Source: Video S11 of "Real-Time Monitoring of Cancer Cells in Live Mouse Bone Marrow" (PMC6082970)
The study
The authors set up two-photon imaging windows on mouse bone marrow (skull, and a femur graft in a dorsal chamber) to follow cancer cells in live mice. Alongside this they culture cancer cells in vitro, with or without other cell types, to test how neighbouring cells affect their growth.

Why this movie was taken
It is one of three in vitro live-cell movies of MCF7-RFP cells: alone, with NIH/3T3 mouse fibroblasts (this one), and with mouse bone marrow cells. The human MCF7 cancer cells carry red fluorescent protein (RFP), introduced by lentivirus, and appear red/pink. No label is described for the NIH/3T3 cells. The grey background looks like transmitted light; the microscope and the cell ratio for this movie are not stated. Single panel; printed clock hh:mm:ss from 00:00:00 to 34:55:30, 382 frames (about 5.5 min apart if evenly spaced). Scale bar 100 µm. The main text numbers the videos differently from the legends; the legend numbering is used here.

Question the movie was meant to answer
How does the red MCF7 cell population change over about 35 h when cultured with fibroblasts?

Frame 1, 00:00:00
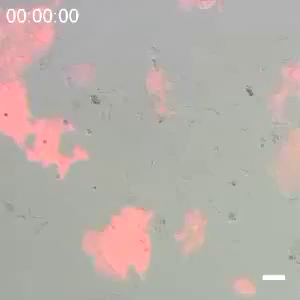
MCF7 cells are human, oestrogen-receptor-positive breast cancer cells that keep much of their epithelial character: E-cadherin junctions hold them together, so they normally grow as cohesive islands that enlarge by division and by spreading at their edges. Here they already form such islands, from patches probably only a few cells across to sheets several hundred micrometres wide, separated by ground without RFP. One island ends in narrow extensions around small RFP-free gaps, which suggests a margin spreading unevenly or pressed by unlabelled neighbours. RFP intensity differs between islands, probably because lentiviral insertion gives unequal expression, although thickness and focus could contribute; the brightest areas are saturated, so cells within them cannot be counted.

The partners, NIH/3T3 mouse fibroblasts, carry no described label. Faint thin outlines between the islands may be flat, spread fibroblasts, but their density cannot be judged; the dark granular clumps are probably debris or dead cells. In other cocultures, fibroblasts supply growth factors and matrix that can promote tumour growth, yet confluent 3T3 layers can also restrain it by contact and by competing for space. The next 35 h will test whether the RFP-positive area expands, holds or shrinks, with area reflecting spreading and survival as well as division.

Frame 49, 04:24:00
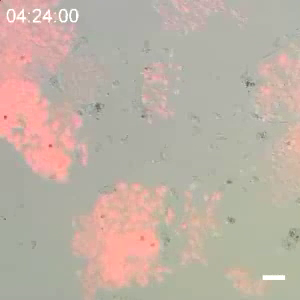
The MCF7 islands are relaxing from compact clusters into flatter, looser sheets, and nearly all of them enlarge together. MCF7 cells typically take a day or more to double, so division cannot explain this much growth in 4.4 h; spreading probably does, as cells grip the substrate, extend lamellipodia at free edges and crawl outward while partly holding their junctions. The large lower island's upper margin advances roughly 100 µm, much of it in the first 1.5 h. Its notch fills, as does the bay between the left island's extensions, which favours uneven spreading over confinement by neighbours.

As cells thin and separate, RFP spreads over more area, so formerly saturated regions resolve into cell-sized spots with gaps, though a focus change may contribute. Small patches loosen most, and a narrow RFP-positive strip now lies detached from the left island's margin, suggesting locally weak cohesion. The patches I took for a few cells hold more. Fibroblasts remain unresolved, so their influence cannot be judged.

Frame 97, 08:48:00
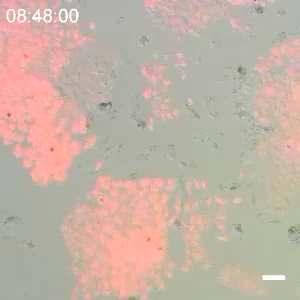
The MCF7 sheets keep flattening and stretching, but more slowly. The large lower island's upper margin gains only tens of micrometres and becomes nearly straight, consistent with leading cells staying coupled, perhaps by junctions and a tensioned actin cable. Dark specks riding on this island move steadily apart, by about a third, so interior cells are displaced or spreading as well as those at the edge. Division probably contributes more as time passes, but cannot be separated out.

Cohesion varies: the left island closes most internal gaps, while the central patch and the right-hand satellite cluster loosen into smaller groups and single cells. The detached strip resolves into separate cells; one or more apparently rejoin the left island, while one remains free, so some detachment is reversible.

The granular, RFP-poor patch beside the left island also enlarges, and a sharp boundary forms between them. It grew out of the small, faintly RFP-positive patch present at the start: as it spreads from roughly 150 to 250 µm across, its RFP signal falls by more than half but stays above the cell-free ground. It is therefore probably a low-expressing MCF7 island whose signal dilutes as its cells flatten, so RFP area undercounts the cancer cells. Any fibroblast effect remains unresolved.

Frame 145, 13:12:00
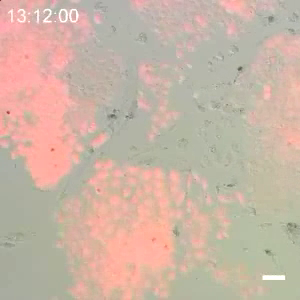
The MCF7 islands still expand, but now very unevenly. In the large lower island, specks riding near the top and in the core separate by about a fifth, while two within the dense core keep their spacing; the upper cells resolve into broad spots with gaps as their margin advances roughly 50 µm. Spreading is therefore concentrated near free edges, where cells can crawl, while the crowded core barely stretches. The left island's specks separate only a few per cent. The free cell between these islands joins the lower one, first as a projecting tip, then as part of its corner, probably by re-forming cell contacts.

An RFP-free band emerges along the corridor between the two islands, and the left island's facing margin becomes straighter. It probably consists of elongated, aligned fibroblasts, the best hint of them so far, though RFP-poor MCF7 cells are possible. It may be confining or guiding that margin, but tension within the island could also straighten it.

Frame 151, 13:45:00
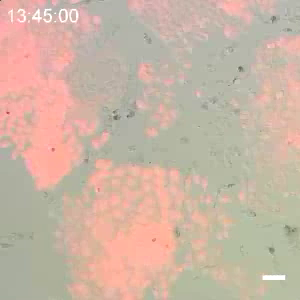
The MCF7 islands barely move over these 33 minutes, so expansion is now too slow to stand out at this timescale. Specks riding on the left and lower islands keep their spacing to within a few micrometres, and the lower island's upper margin holds, so neither sheet is measurably stretching.

Only small groups rearrange. The central patch's narrow lower tail shortens into a blunter cluster, probably as weakly held cells retract and reposition. The elongated RFP-positive body beside the left island bends, then resolves into two lobes. At roughly 80 µm long it was probably two adjoining cells; without visible mitotic rounding, division is not established.

The sharper gaps in the left and right islands appear all at once with a compression refresh, so they do not show cells separating. The corridor band largely vanishes in the same step, so I withdraw it as good evidence for aligned fibroblasts.

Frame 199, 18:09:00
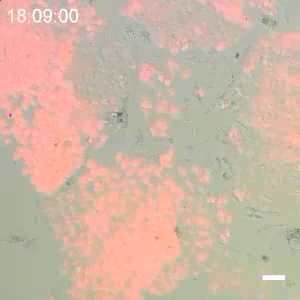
The MCF7 islands now grow mainly by rearranging at their margins. The lower island's straight upper edge becomes scalloped from about 15 h, so any tensioned cable there was weak or transient. By 16:41 a narrow RFP-positive tip projects from it, then lengthens; by 18:09 it reaches about 50–70 µm ahead on a broader, several-cell base. It probably represents leader-like cells pulling attached followers, though a cell starting to detach could begin similarly. The dense core barely stretches, and the left island's specks even draw slightly closer.

Residual adhesion also gathers small groups: the two-lobed body rejoins the left island's margin, while the central patch's tail compacts into a rounded cluster separate from its neighbours.

Near the right island, slender bodies with long, thin processes become visible from about 16:41. They are better fibroblast candidates than the corridor band, but their effect on MCF7 growth remains unshown.

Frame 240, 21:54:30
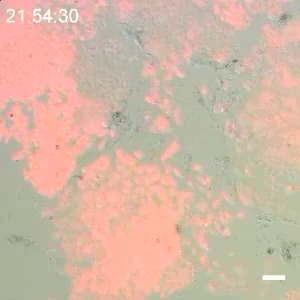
The MCF7 margins now reorganise more than they advance. The projecting tip pinches away from the lower island: its broad base narrows, and by 21:16 a rod-like body roughly 100 µm long, probably more than one cell, points outward with little or no contact. Its front gains only a few tens of micrometres, so my leader-cell reading weakens; motile cells pulling through weak junctions fit better. Nearby margin cells form lobes separated by clefts, while the satellite cluster scatters into elongated bodies, consistent with local loss of cohesion. The left island and the lower island's dense core show no renewed stretching, but a speck in the lower island's upper zone moves another 35 µm or so away from the core, about a tenth of their separation. Upper cells there are still spreading or being drawn outward.

Between the granular patch and the upper sheet, dark granular clumps give way to slender bodies with processes by about 20:37, partly at a compression refresh, so the timing is loose. Some clumps I called debris may therefore be fibroblasts spreading or moving through. Near the right island, a slender body shifts position. They may contact MCF7 cells, but nothing yet shows that they cause the scattering.

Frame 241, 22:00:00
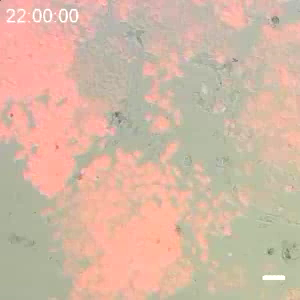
The MCF7 sheets show no measurable change over these 5.5 minutes. Specks riding on the left island and in the lower island's core keep their positions, and the rod-like body off the upper margin holds its place. That fits the slow rearrangement seen recently: epithelial cells crawling at even 10–20 µm per hour would move only 1–2 µm.

The altered gaps, lobes and RFP texture appear everywhere at once, so they most likely reflect a compression refresh rather than cells separating or rejoining.

The unlabelled cells also look different. A dark clump near the upper right now appears as a compact, rounded body about 35 µm away, far too fast for typical fibroblast crawling; loose material drifting or delayed image updating is more likely. Between the central patch and right island, the refreshed outlines suggest a group of unlabelled cells, possibly fibroblasts. Because such outlines can lag, my earlier timing and displacement of the slender bodies are less secure.

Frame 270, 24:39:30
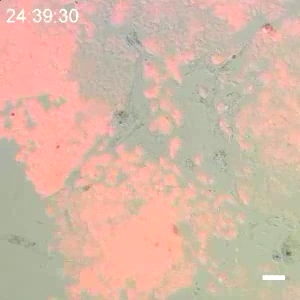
Slender unlabelled cells, probably NIH/3T3 fibroblasts, now occupy the channels between MCF7 islands. In the corridor beside the lower island, a narrow body lengthens progressively from about 22:55, and by 23:44 a thin process curves past the left island's tip. Another slender outline extends from the dark clump at the corridor's upper end. Because these changes build over successive frames, I again favour fibroblasts in this corridor, though not the withdrawn evidence. A separate dark-centred body low in the corridor shifts about 45 µm from 23:22 onward, reaching the lower island's margin. Near the upper right, a thin process also spans roughly 200 µm of open ground by 24:39. Such elongation fits cells polarising and crawling along available substrate.

The left island's facing margin loses its notch and looks straighter at 23:22, but the change coincides with a compression refresh, so its true timing and speed are unknown. Fibroblast contact could guide or confine that margin, but MCF7 tension or gap filling would look similar. The detached rod-like MCF7 body pivots rather than travelling far, while specks in the left island and lower core keep their spacing. Fibroblast presence is therefore clearer than any effect on MCF7 growth.

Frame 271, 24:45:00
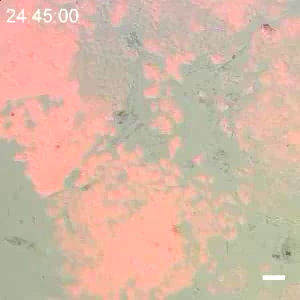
The MCF7 islands show no measurable growth over these 5.5 minutes. Specks riding on the left island and in the lower island's core keep their positions, and the detached rod-like body stays in place, as expected if the cells now rearrange over hours. RFP texture and gaps change across the whole field at once, so this is most likely another compression refresh, not cells separating or dividing.

The refresh does test the fibroblast evidence. The oblique slender body in the corridor survives, though fainter, as does the long process near the upper right, so both probably belong to real elongated cells. The thin process curving past the left island's tip is less distinct, and the slender outline beside the right island largely disappears, making those two less secure. In the open ground at lower left, an unlabelled body now looks spindle-shaped, consistent with a spread fibroblast lying away from any MCF7 island. None of this shows fibroblasts altering MCF7 growth.

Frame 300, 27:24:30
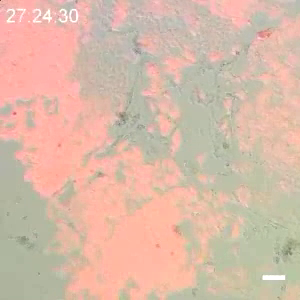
A probable fibroblast crawls out of the corridor and in among the lower island's MCF7 cells. The compact dark-centred body that lay low in the corridor moves about 85 µm in 2.7 h, away from the left island's tip, with nearly all of the travel done by 26:51. That pace, roughly 30–40 µm per hour, is plausible for a migrating 3T3 cell, and neighbouring specks move far less, so it is not simply carried by the sheet. It may still be a dark, sick MCF7 cell or debris riding on a motile cell. The granular clump at the corridor's upper end is a different object and shifts by less than 20 µm.

The lower island's upper lobes broaden and merge, partly filling their clefts, probably as margin cells spread into free space. Its upper zone also keeps moving away from the core, by another 30 µm or so, whereas the core and the left island hold their spacing.

Elsewhere, thin processes lengthen above the corridor and beside the right island, suggesting more elongated fibroblasts. The spindle-shaped body at lower left instead shortens, as a crawling cell does when it retracts its tail. The dark upper-right clump I called loose material now contains RFP, so it probably includes a compact, perhaps dying, MCF7 cell. Fibroblast motility is better supported, but not any effect on cancer growth.

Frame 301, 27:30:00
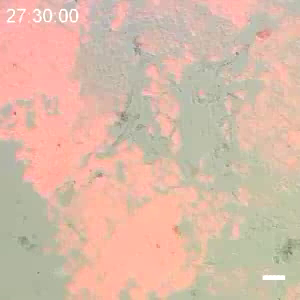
The MCF7 islands show no measurable growth over these 5.5 minutes: specks riding on the left island and in the lower island's core hold their positions. RFP texture and margins change across the whole field at once, most likely another compression refresh rather than cell movement.

Two separate unlabelled objects survive this test. The migrating dark-centred body, now among the lower island's cells, stays within a few micrometres of its last position. The granular clump at the corridor's upper end also stays put, and slender processes persist above it and below it, running down the corridor. They suggest an elongated fibroblast at the clump, although the two processes could belong to different cells.

The long upper-right process also persists, but the thin vertical outlines beside the right island and the oblique one below it fade, so more elongated fibroblasts there are less secure. The RFP-containing dark clump remains compact.

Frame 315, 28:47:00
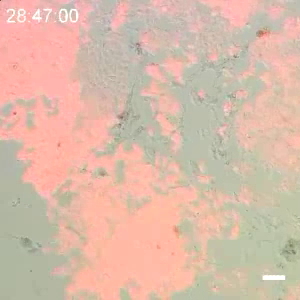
The migrating dark-centred body, a probable fibroblast, has paused among the lower island's cells: it shifts only about 10 µm in 77 minutes, where its earlier pace would have carried it about 40 µm. Crawling fibroblasts commonly alternate runs and pauses, but enclosure by MCF7 cells could also hold it.

The granular clump at the corridor's upper end also stays within a few micrometres. Its upper process persists, but the smooth lower one breaks into short granular pieces from about 27:57. That could be process retraction or a second cell moving away, so a single bipolar cell there is uncertain.

Other unlabelled cells extend. A thin outline builds along the central patch's outer side from about 28:08, and the spindle-shaped body at lower left regains a long process. Near the corridor's lower end, an oblique unlabelled body becomes visible as a cleft opens in the lower island's upper corner; it may be wedging in or simply occupying space that MCF7 cells vacated.

Beside the right island, narrow RFP-positive strips shorten into compact bodies, probably as weakly attached MCF7 cells retract. Specks in the left island and the lower core hold their spacing, so there is still no core stretching or clear fibroblast effect on growth.

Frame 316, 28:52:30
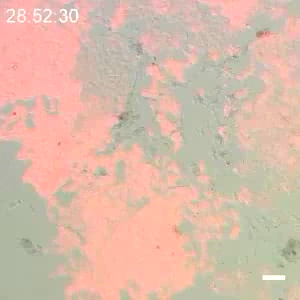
The MCF7 islands show no measurable growth over these 5.5 minutes: specks riding on the left island and in the lower island's core hold their positions. Margins and RFP texture change across the whole field at once, most likely another compression refresh rather than cells spreading or separating.

The migrating body among the lower island's cells stays put, so its pause continues. The granular clump at the corridor's upper end also keeps its place, and its upper process persists, though fainter. Below it, the granular pieces give way to outlines that include an oblique, spindle-like body. This slightly favours a second unlabelled cell over debris from a retracting process, but does not settle it.

Other fibroblast evidence weakens. The outline along the central patch's outer side and the lower-left cell's long process largely disappear, so the extensions I described there are less secure. The oblique body at the lower island's corner blurs while its cleft remains, so wedging in by a fibroblast is unsupported.

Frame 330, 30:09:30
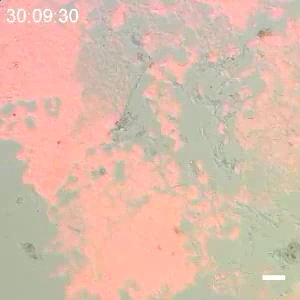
The granular clump at the corridor's upper end, which has lain beside the RFP-poor sheet since the start, now moves. Its dark centre drifts about 40 µm along the left island's corridor-facing margin, and the material around it becomes longer and more granular. The migrating body among the lower island's cells stays still, so this is not that cell turning back. The clump may be a fibroblast crawling, or dark material shifted by one.

Beyond the clump, a faint, bent outline develops over the same 77 minutes into a straight, sharply defined strand about 200 µm long, reaching the central patch's upper cluster. A fibroblast process or aligned cells under tension would look like this. Because the strand follows the RFP-poor sheet's outer margin, however, a taut edge of that sheet is also possible.

Small RFP-free gaps begin to show in the faint upper sheet, perhaps as its cells pull apart. Below the right island, an oblique slender outline that faded earlier is visible again at almost 200 µm, so it probably is a real elongated cell.

The left island's specks draw about 5% closer and the lower core's keep their spacing, while the main MCF7 margins barely advance. Fibroblast-like motility continues without a visible change in cancer-cell growth.

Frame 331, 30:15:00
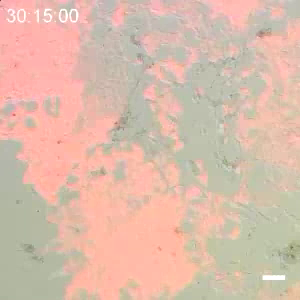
The MCF7 islands show no measurable growth over these 5.5 minutes: specks riding on the left island and in the lower core keep their positions. Gaps, margins and RFP texture alter across the whole field at once, most likely another compression refresh rather than cells separating.

The granular clump in the corridor holds its new position, so its shift along the left island's margin survives the test. Its sharp, straight strand, however, is now only a faint, interrupted line. A process could detach this quickly, but the timing favours the refresh, so my reading of a taut strand is less secure. The RFP-free gaps in the upper sheet are still there, which supports real openings. Below the right island, the oblique slender outline persists, again consistent with an elongated fibroblast.

Near the corridor's lower end, a narrow unlabelled line still runs between MCF7 lobes at the lower island's upper corner. This modestly revives the idea of a fibroblast process lying in that cleft, though a simple gap between MCF7 cells would look similar, and neither shows an effect on growth.

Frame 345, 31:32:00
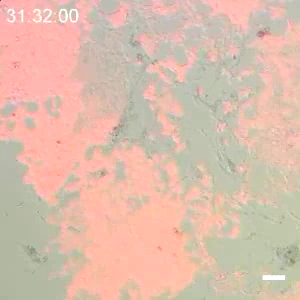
The faint upper MCF7 sheet is coming apart. Beside the central patch's upper cluster, two adjoining RFP-free gaps widen over successive frames to about 50–60 µm each, and other gaps enlarge nearby. Their granular cell texture fades with the RFP, so MCF7 cells are probably retracting from these places rather than only losing signal; cell death or displacement by flat, unlabelled cells is also possible.

The granular clump in the corridor shifts only about 20 µm further along the left island's margin and becomes more slender. The strand beyond it rebuilds from about 30:42 until it again links the clump to the upper cluster. Its return after the refresh favours a persistent structure.

Beside the right island, a curved, slender unlabelled body roughly 150 µm long becomes continuous, and a branched outline sharpens above it. Both fit elongated fibroblasts. Next to them, RFP-positive fragments resolve into compact bodies by about 30:53 and stay compact without visibly splitting. They are probably weakly attached MCF7 cells rounding up; mitosis or early death is possible.

The line in the lower island's corner cleft gives way to a plain gap, weakening the fibroblast-process reading. Specks in the left island and lower core hold their spacing.

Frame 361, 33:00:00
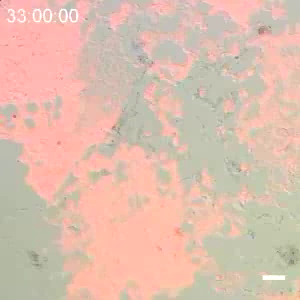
The upper MCF7 sheet keeps opening. The two gaps beside the central patch's upper cluster become one smooth-edged hole about 130 by 80 µm, bordered by a narrow RFP-positive rim, and a second hole farther along the sheet reaches roughly 90 µm. Some of this appears at a compression refresh near 31:37, so the exact speed is uncertain, but the openings remain through the next refresh at 33:00. Cells that pull back while their contractile edges stay joined would leave rounded openings like these; death or unseen flat neighbours could contribute.

The granular clump in the corridor stays within about 10 µm for 88 minutes. Material around it broadens briefly near 32:16, then narrows into a slender shape, perhaps as a cell there makes local protrusions without net crawling. The strand to the upper cluster remains recognisable at 33:00, though interrupted. Including the clump, it spans about 300 µm, which is long for one 3T3 cell, so two or more cells aligned end to end, or the RFP-poor sheet's own margin, are likelier than a single process.

The long curved body beside the right island now appears short and granular, but this coincides with the refresh. Nearby compact RFP-positive bodies remain unsplit, giving no support for mitosis. Specks in the left island and lower core keep their spacing.

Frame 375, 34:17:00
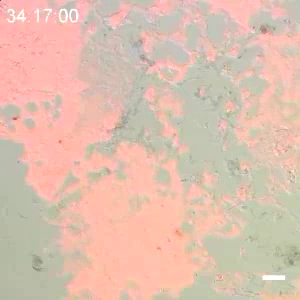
The upper MCF7 sheet now consists partly of RFP-positive strands around rounded openings. The large hole holds its size at about 140 by 85 µm, while the second lengthens to roughly 110 µm, so opening continues but more slowly. In the central patch's upper cluster below them, a weak RFP-poor area becomes a sharply outlined gap with granular contents by about 34:06. Cells may be parting there, or an unlabelled or RFP-poor cell may lie within the ring.

The granular clump in the corridor makes little net progress. Its dark centre shifts about 20–30 µm back toward the central patch by 33:55 and then stalls, while dark granules spread along it. The strand beyond it blurs and broadens gradually, so tension along it may have eased, or overlapping cells may have shifted.

On the lower island's outer side, a pointed lobe becomes a rounded hook around a gap, probably as margin cells spread. Compact RFP-positive bodies near the right island turn more granular, possibly stressed cells rounding up, though death is not established.

The left island's specks draw slightly closer, by about 10 µm, so that interior may be contracting a little; the lower core does not clearly stretch. No fibroblast effect on growth is shown.

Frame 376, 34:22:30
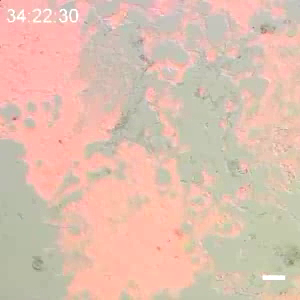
The MCF7 islands show no measurable growth over these 5.5 minutes: specks riding on the left island and in the lower core hold their positions, and the outer margins stay put. RFP texture and small groups alter across the whole field at once, so this is most likely another compression refresh rather than cells parting or rejoining. The rounded holes in the upper sheet survive it, so they are real openings.

The granular clump also stays beside the left island's corridor-facing margin, so its pause continues. The strand toward the central patch's upper cluster persists but looks thinner again, which weakens my suggestion that its tension eased or its cells shifted; the broadening may have been image lag.

The MCF7 hook on the lower island's outer side still encloses its gap, supporting a real change in margin shape. The gap in the upper cluster also remains, but its granular contents fade, leaving less reason to place an unlabelled cell inside. Compact RFP-positive bodies near the right island remain unsplit, with no sign of completed division.

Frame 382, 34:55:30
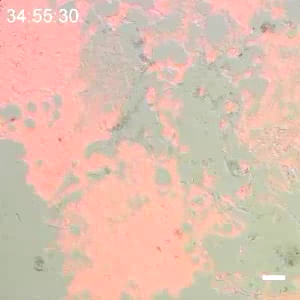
One compact MCF7 body beside the right island probably rounds up and partly loosens its grip on the substrate. Between 34:33 and 34:39 it changes from a dull RFP-positive spot to a brighter, rounder one with a light rim, as thicker, refractile cells often look. It stays that way to the end, while a similar body just below barely changes. This modestly revives mitotic rounding, which I had considered unsupported, but early death or detachment is equally possible: it does not split within the last 16 minutes.

The granular clump in the corridor stays near its place, with its strand still visible. The holes in the upper sheet keep their size. Below the right island, the oblique slender outline sharpens again. Specks in both large islands keep nearly the same spacing.

Over 35 h, the RFP-positive area rises about three and a half times. Roughly 60% of the gain comes in the first half-day, probably mainly by spreading, and the area levels off after about 28 h as holes offset remaining growth. Division cannot be counted, and this coculture alone cannot show whether fibroblasts promoted or restrained MCF7 growth.

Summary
MCF7 cells adhere to one another and to the substrate, and the balance between the two sets island shape. At 0 h they form compact, separate islands. By 4:24 nearly all have enlarged, too fast for division alone, so cells were probably flattening and crawling outward. Spreading slows by 8:48, concentrates at free edges by 13:12, and gives way to rearrangement by about 18 h. Small groups then detach, rejoin or compact, while the left and lower islands partly merge and fill gaps between 18 and 27 h. The lower island's core barely stretches, but its upper zone keeps moving away from the core until about 27 h. From about 29 h the faint upper sheet opens into rounded holes, the largest about 140 µm long, and the left island's specks draw about 10% closer. One compact MCF7 body probably rounds up at about 34:39 without visibly splitting.

Unlabelled slender cells, probably NIH/3T3 fibroblasts, become clearer in the channels from about 23 h. The best candidate, a compact dark-centred body, moves about 85 µm from the corridor in among the lower island's cells by 27:24, then nearly stops. A separate granular clump at the corridor's upper end shifts about 60 µm between 28:52 and 31:32. A long strand leads from it, formed by several cells or by the edge of an RFP-poor sheet.

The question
The RFP-positive area grows about three and a half times, from roughly one-sixth to 60% of the field. About 60% of the gain is present by half a day and 80% by 18 h; after about 28 h the area stays level. The movie answers the question partly. Expansion of the population's footprint is clear from the 0:00, 18:09 and 34:55 frames. An increase in cell number is likely, but I could not count cells or confirm any division; spreading, entry from outside the field, focus and saturated RFP also affect area, and low-expressing cells escape it.

In the companion movie of MCF7 cells alone, cells flatten just as early without fibroblasts, and area rises about fivefold to over 80% of the field by 32 h, still increasing at the end. With bone marrow cells it stays near 5% and does not expand. The lower, levelling growth here is therefore compatible with fibroblasts restraining MCF7 expansion after about 18 h, but does not show it: these are single fields with different starting clump sizes and imaging, and the fibroblasts are unlabelled.

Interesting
1. The faint upper sheet, nearly continuous at 27:30, breaks into RFP-positive strands around rounded holes by 33:00, losing cell texture as well as RFP there. Smaller gaps inside the left island also round off between 27:24 and 34:55. Contractile tension with weakened substrate grip could do this, as could cell death, phototoxicity or flat, unlabelled neighbours pushing in. The openings are clear, their cause unknown. Test with uncompressed imaging, a death marker, a fibroblast label and myosin inhibition.

2. The left and lower islands' margins facing open ground advance only a few tens of micrometres after 18:09, while gaps between islands fill. Cohesive tension, exhausted spreading or flat neighbours could hold them. In other cocultures, MCF7 cells and normal breast fibroblasts adhere directly to each other [PMC3296689], so contact could matter. The stall is clear, its cause unknown. Test with labelled fibroblasts, traction-force imaging and junction or myosin inhibition.

3. The granular, RFP-poor patch beside the left island begins as a small, faintly RFP-positive patch, dims as it spreads, then slowly brightens again while keeping a sharp border. It is probably a low-expressing MCF7 island, so RFP undercounts cancer cells. The origin is clear, the identity probable; signal from overlapping cells could contribute to the later brightening. Test with human-specific and epithelial markers.

